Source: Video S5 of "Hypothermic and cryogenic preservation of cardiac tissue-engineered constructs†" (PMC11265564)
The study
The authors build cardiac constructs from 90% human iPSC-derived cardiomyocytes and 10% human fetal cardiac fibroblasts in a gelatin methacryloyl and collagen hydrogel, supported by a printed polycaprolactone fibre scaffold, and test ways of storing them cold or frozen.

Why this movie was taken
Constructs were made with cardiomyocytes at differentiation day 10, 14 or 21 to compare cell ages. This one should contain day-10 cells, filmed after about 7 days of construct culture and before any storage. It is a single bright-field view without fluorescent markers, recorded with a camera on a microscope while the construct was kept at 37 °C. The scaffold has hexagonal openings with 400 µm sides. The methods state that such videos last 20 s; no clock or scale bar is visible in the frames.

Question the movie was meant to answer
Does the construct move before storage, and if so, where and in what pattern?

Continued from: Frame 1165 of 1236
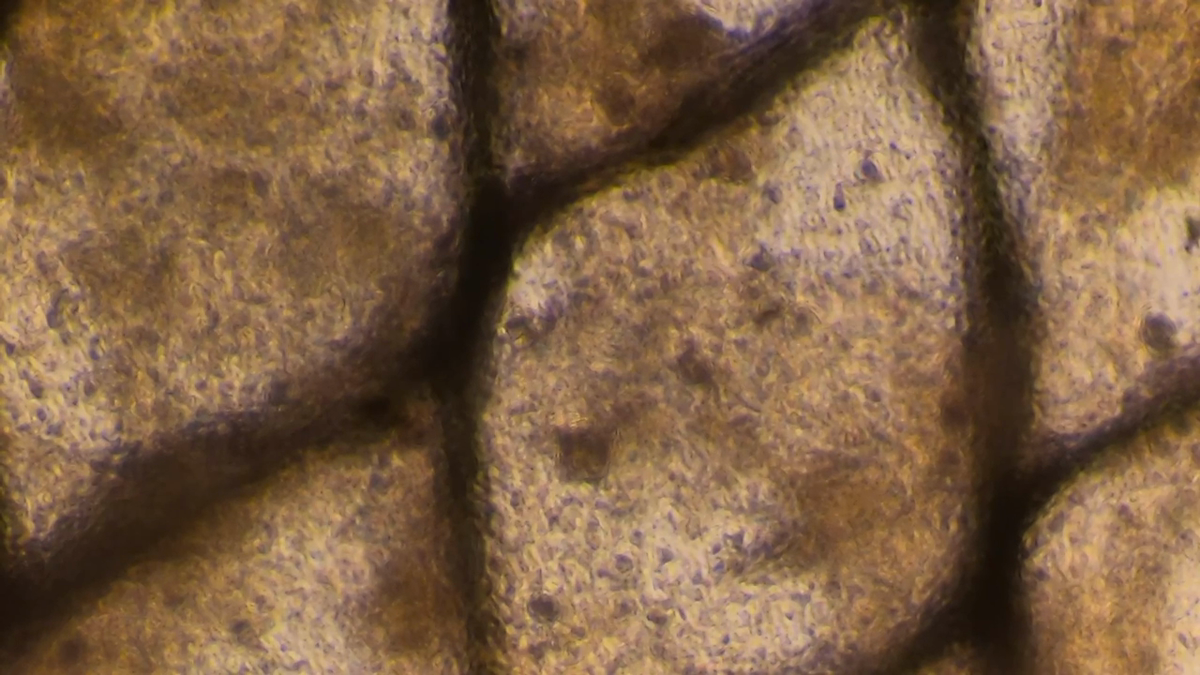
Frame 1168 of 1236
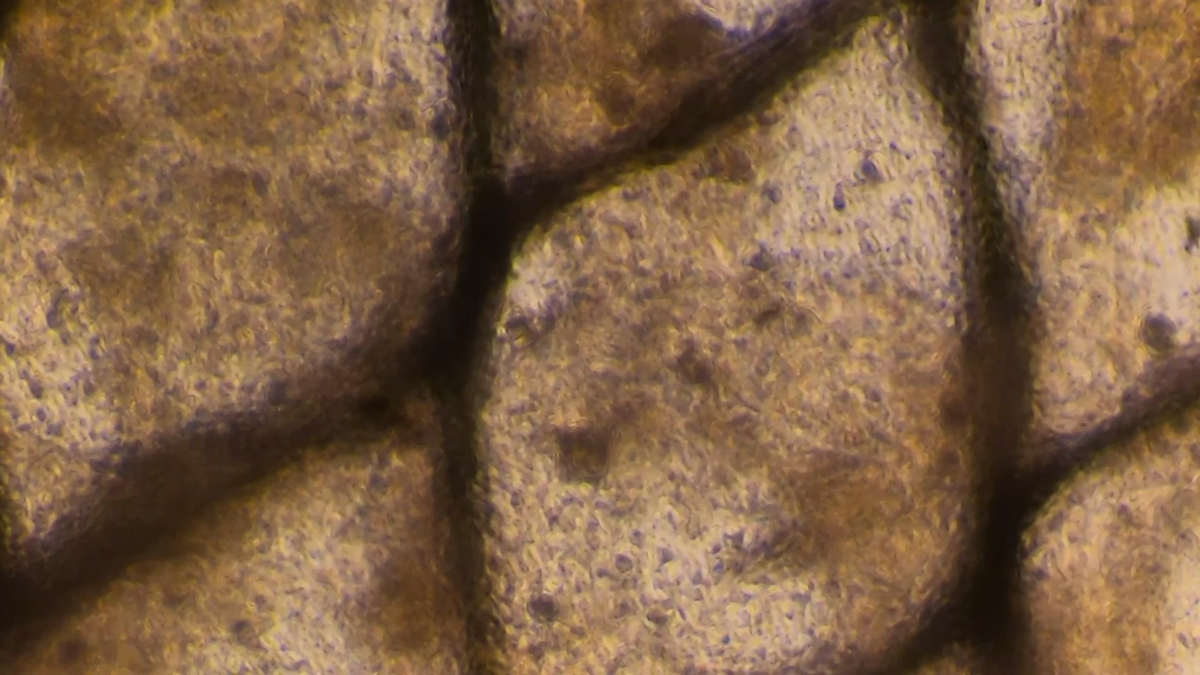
The tissue does not visibly move over these three frames. Beside the fibre junction, the cells in the large left opening keep their spacing from the wall, and the small cell cluster at the edge of the thin, bright patch in the central opening stays in place. The slight differences in grain have no shared direction.

If the movie lasts 20 s, this interval is only about 0.05 s, much shorter than the roughly 0.2 s over which earlier twitches developed. The stillness therefore fits the resting phase after the last beat, when calcium is probably low and few cross-bridges are pulling, but it cannot show that the local pacemaker has stopped. Nor does it add evidence about coupling: the junction would stay still if neighbouring cells were at rest, or if their force were too small to bend the stiff polycaprolactone.

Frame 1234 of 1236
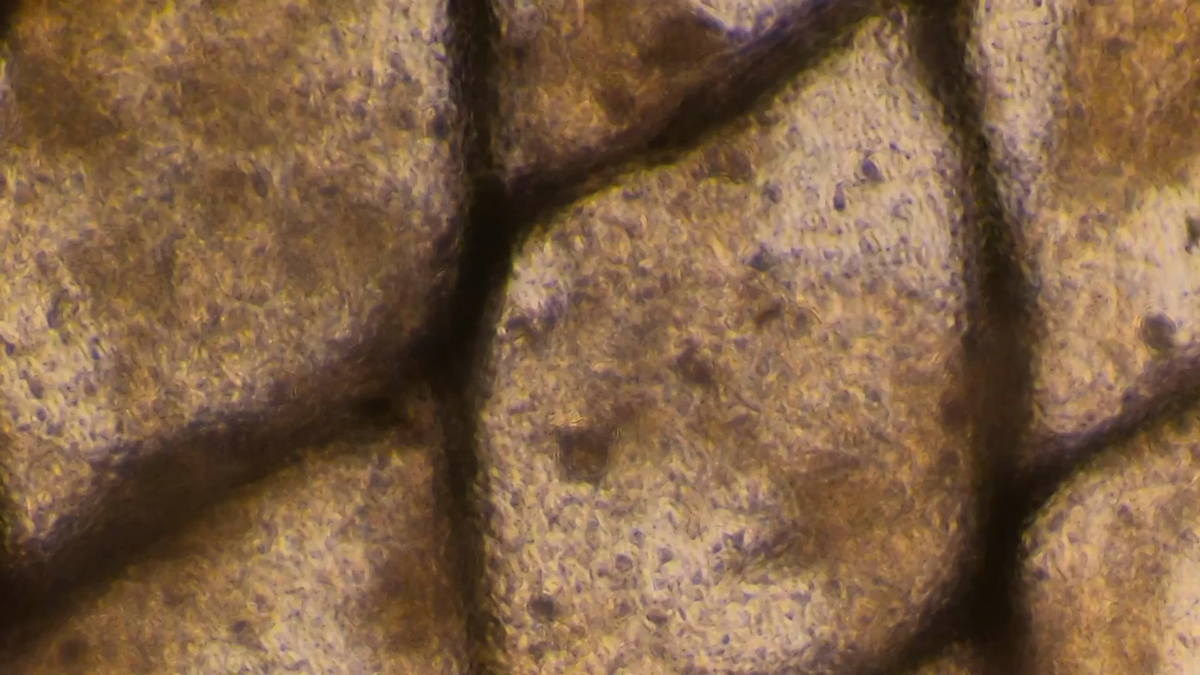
Two openings contract at different times here. First the dense clump in the central opening twitches for a fourth time while the left opening rests, about 4.1 s after its previous twitch if the movie lasts 20 s, and it has largely relaxed before the left opening starts. Then the tissue in the large opening left of the fibre junction begins its thirteenth beat: the dark streak sharpens, the pale, elongated cells lose their outline and the dark cell by the upper dense patch stands out. Its pacemaker had not stopped, but the pause of about 2.2 s is the longest of the movie. The movie ends too soon to show relaxation.

The small opening above the junction starts to move with this last beat. In the central opening, the small cell cluster beside the junction stays in place, so nothing there suggests that the beat crosses into that opening. The dense patch beside the fibre in the lower-left opening also begins one of its slow, weak movements slightly before the left opening does. The separate timing fits several pacemaking groups, with only some openings sharing a beat, and the fibre walls remain still.

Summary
This engineered heart tissue beats on its own, but as several local groups rather than one muscle. The strongest group fills most of the large opening left of the fibre junction. Probably, pacemaking cells depolarise, neighbours release calcium and shorten, and the tissue resets through calcium removal and gel recoil. Times assume a 20 s movie.

The left opening makes twelve complete beats and starts a thirteenth, passing half-contraction at about 0.8, 2.6, 4.4, 6.2, 7.4, 9.1, 10.1, 11.7, 13.2, 14.4, 16.0, 17.7 and 19.9 s. Intervals range from 1.1 to 2.2 s and average 1.6 s (about 38 per minute). Each beat lasts about 0.4 s at half height and 0.6 s in all. Cells on both sides draw inward by a few micrometres and return, without visible weakening or compaction.

The small opening above the junction moves weakly with every one of these beats. A dense clump in the central opening keeps different time: it twitches four times, at about 3.9, 8.7, 15.1 and 19.2 s, always while the left opening is relaxed or only just starting.

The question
Yes, the construct moves before storage, and the movement is patchy and mostly unsynchronised. The left opening and the small one above the junction share a rhythm; the central clump has its own. Weaker, repeated movements, too small to see easily, also occur in a dense patch of the lower-left opening (about every 2.1 s), in a small group beside the right upright fibre (about every 1.3 s) and in the lower-right opening (twice, 11 s apart). I am confident of the first three regions and moderately confident of these last three.

The fibre walls hardly move. Most of the central opening shows no detectable beat, so its cells may be silent, too weak, or not cardiomyocytes. In the companion recording listed as day-14 cells, by contrast, all the openings sampled move together, 26 times in a movie of similar length. One movie per age cannot show that cell age is the cause.

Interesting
1. Neighbouring openings differ in coupling. The opening above the junction moves within about 0.02 s of the left one, and seemingly more strongly away from the shared fibre than beside it, which hints at active cells rather than drag; its movement is small, so confidence is moderate. The central clump ignores both. Cell bridges over or under some fibres, or gaps between clumps, could explain this. Calcium imaging across the fibres, with and without a gap-junction blocker, would test it.

2. The left rhythm is irregular: three intervals are short (about 1.1–1.2 s) and one is 2.2 s, while most are 1.5–1.8 s. Competing pacemakers, intermittent conduction or one unstable pacemaker could do this. Yet beats after short pauses last as long and are about as strong, within several per cent, so calcium recovery may be nearly complete within a second. I am confident of the variability, not the cause. Voltage imaging over several minutes, with paired stimuli at varied spacing, would help.

3. Movement in the left opening falls from its middle to almost nothing beside the upright fibre. Stiff fibres may anchor the gel, or active cells may be sparse near the wall. Confidence is high for the pattern and low for the cause. Embedded beads imaged in depth with a cardiomyocyte calcium reporter would separate these.

